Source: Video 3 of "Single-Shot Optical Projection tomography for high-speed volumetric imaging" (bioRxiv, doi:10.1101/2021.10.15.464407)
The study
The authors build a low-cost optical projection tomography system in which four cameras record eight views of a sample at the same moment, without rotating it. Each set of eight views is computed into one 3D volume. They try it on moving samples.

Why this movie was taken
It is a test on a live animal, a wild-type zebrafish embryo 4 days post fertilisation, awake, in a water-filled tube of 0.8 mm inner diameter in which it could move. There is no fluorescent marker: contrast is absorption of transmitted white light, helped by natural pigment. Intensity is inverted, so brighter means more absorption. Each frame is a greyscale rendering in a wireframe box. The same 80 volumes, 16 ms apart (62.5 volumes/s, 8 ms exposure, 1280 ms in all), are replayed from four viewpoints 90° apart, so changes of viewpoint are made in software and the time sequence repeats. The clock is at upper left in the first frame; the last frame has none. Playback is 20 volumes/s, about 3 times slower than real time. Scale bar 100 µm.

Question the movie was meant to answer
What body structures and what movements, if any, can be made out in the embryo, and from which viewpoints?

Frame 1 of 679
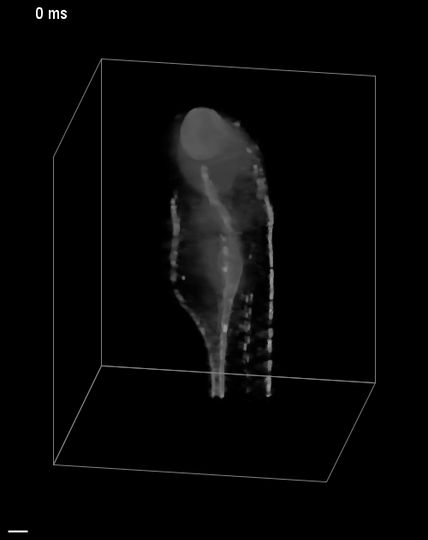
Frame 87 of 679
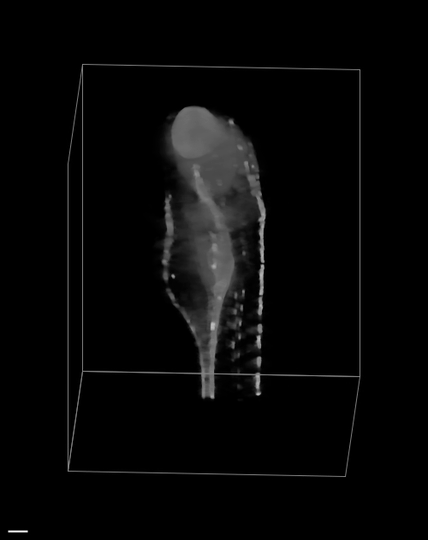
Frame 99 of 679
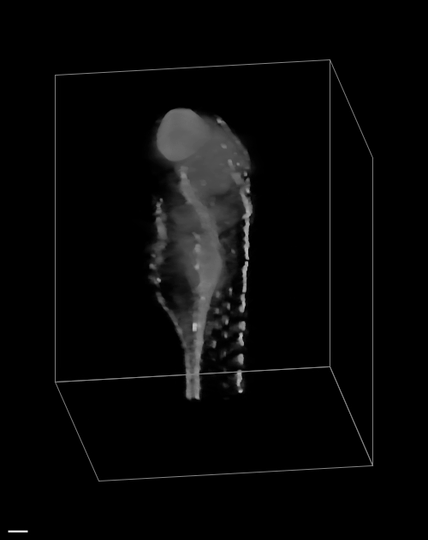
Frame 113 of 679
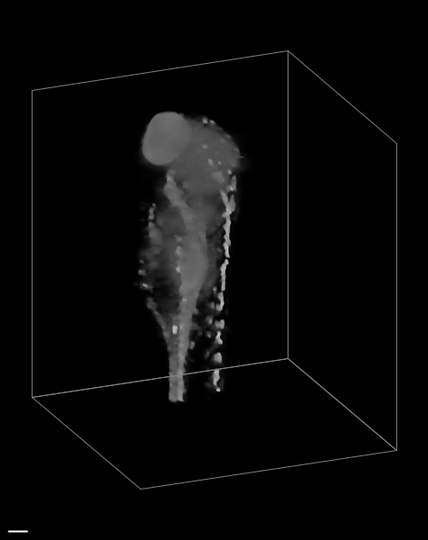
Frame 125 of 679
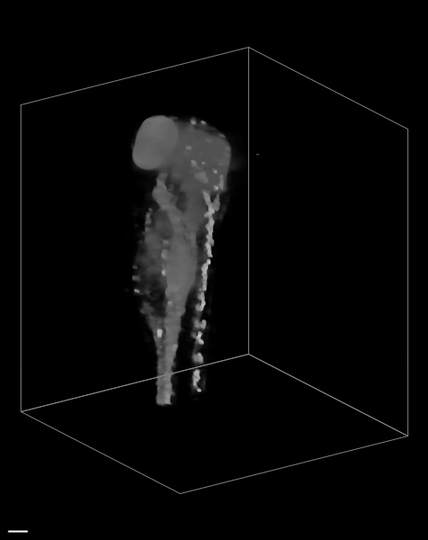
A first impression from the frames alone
Two label-free heart chambers, nearly out of step, in a freely held awake larva. The notes found one chamber at the belly wall filling at about 300, 690 and 1060 ms, and one about 50 µm deeper peaking roughly 100 ms earlier, from both flanks. Blood absorption alone may therefore give atrioventricular timing while the trunk also moves. The rate, about 2.5 Hz, is slower than usual at 28 °C. Only three beats are recorded and both flanks replay the same volumes, so the second is not independent evidence.

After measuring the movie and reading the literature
Awake fish larva's heart chambers pulse in sequence
In one awake, unlabelled 4-day-old zebrafish, two neighbouring spots behind the belly wall darken alternately in all three recorded beats, about 2.6 times a second, as the two chambers of an ordinary fish heart would, and the authors themselves point out the heartbeat.

A fish heart passes blood through chambers in a row, so in transmitted light each should darken and clear in turn. The first reader suspected this from stills. The alternation is there, in 3 of 3 beats of one fish. What cannot be tested is chamber identity: there is no marker and no second animal with a trackable heart.

One compact patch behind the front of the belly pigment pulses about 2.6 times per second in both flank replays. These replay one recording, so the better check is Video 4, which sets a raw camera projection beside the reconstruction. Its sway matches the main movie (r = 0.97), and its raw half carries the same pulse: 1,848 pixels pass at the heart frequency, at most 35 at six others.

The patch has two zones that mirror each other (r = -0.87). The deeper peaks at 176, 560 and 944 ms; the one on the belly wall at 288, 672 and 1040 ms. Peaks are about 100 ms apart; over the whole waveform the lead is 165 ms of a 382 ms cycle. It is 157-167 ms cycle by cycle, and 147-169 ms if the measured region is moved. The deep zone clears within about 20 ms of the wall zone filling, in every beat. Atrium feeding ventricle is the natural, inferred reading.

A third zone, missed by the reader, lies further forward and peaks about 110 ms after the wall zone. It fits an outflow tract, but two results weaken that: it is faint in the reconstruction (R2 0.52), and a patch behind the presumed atrium peaks at nearly the same time.

Flicker is excluded because the uncorrected raw projection gives the same delays. Sway is mostly at other frequencies. Reconstruction artefact cannot explain a raw signal. A chamber rocking in a straight line gives only two phases; one rocking round an ellipse can give more, though spread smoothly and not clustered. It remains possible but unlikely. Wall movement probably contributes, so the delay describes mechanics and not electrical conduction.

The rate cannot be called slow: published rates depend on temperature, and I found none stated here.

The authors already say the heartbeat is visible and devote Video 4 to it. I found no chambers, rate or delay stated; Figure 6 is one time point and Figure 7 shows the tail. Alternating chambers are established in larval zebrafish (PMC8771564), and atrium and ventricle have been measured from ordinary video (PMC8533103).

So the finding is real and sensibly read, but it is normal physiology. What remains is a modest demonstration of the method in one awake animal.

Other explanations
1. Global flicker, about 0.01: render flickers roughly ±10% but the raw mean varies by 1% or less; uncorrected raw gives the same delays.
2. Body sway, about 0.01: sway power mainly near 1.9 and 4.6 Hz, 5% at 2.6 Hz; registered and unregistered results agree. Against: 35 raw pixels do pass at 2.0 Hz, so sway is not wholly removed.
3. Eight-view reconstruction artefact, about 0.01 as cause: raw projection shows the same zones. Render outlines may still be distorted.
4. One rocking chamber or pericardial wall, about 0.05. A simulated straight rocking blob gives only two opposite phases, so it fails to give a third. A simulated elliptical path gives every phase, spread smoothly; observed phases cluster with gaps. So the third phase alone does not exclude it; the hand-over of emptying and filling and the position of zones argue against it, not decisively.
5. For the anterior zone, jaw or gill movement or another tissue pushed by the heart, about 0.3. Not testable without a marker.

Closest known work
Nearest: PMC8771564 (opened, passages): beating larval hearts at 3 and 5 dpf with a calcium reporter; excitation reaches the ventricle with a delay so atrium and ventricle alternate, and ventricular filling depends largely on atrial contraction. Same biology; differs in fluorescence and agarose mounting. What is left as new is only seeing it label-free, in 3D, in an awake moving larva.
PMC8533103 (opened, passages): video software using atrium and ventricle regions, and an atrium-ventricle relaxation interval. Same kind of measurement; 2D.
PMC7005164 (opened, passages): label-free heart rate in unanaesthetised fish embryos; chambers not separated.
PMC6333808 (opened, passages): bright-field rate without anaesthesia or restraint at 2 dpf, one region mainly over the ventricle.
PMC8284633 (opened, passages): 200 volumes/s, blood cells from atrioventricular canal to outflow; anaesthetised, embedded, fluorescent.
PMC5946799 (not opened, search abstract): 3D flow through the heartbeat at about 3 days.

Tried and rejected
Flicker, sway and reconstruction streaks rejected as causes. My first draft held that a third phase rules out a rocking chamber; the elliptical simulation shows it does not, and that claim is withdrawn. My first delay precision (bootstrap only) was too tight and is widened. Dorsal replay hides the heart and ventral shows only the ventricular zone, so atrial side was not measured. A variable strip below the heart in raw lacks the heart frequency (R2 0.01); not pursued. Videos 5, 6 and 7 were inspected by eye only. The second flank replay and Video 4 were not counted as extra beats.

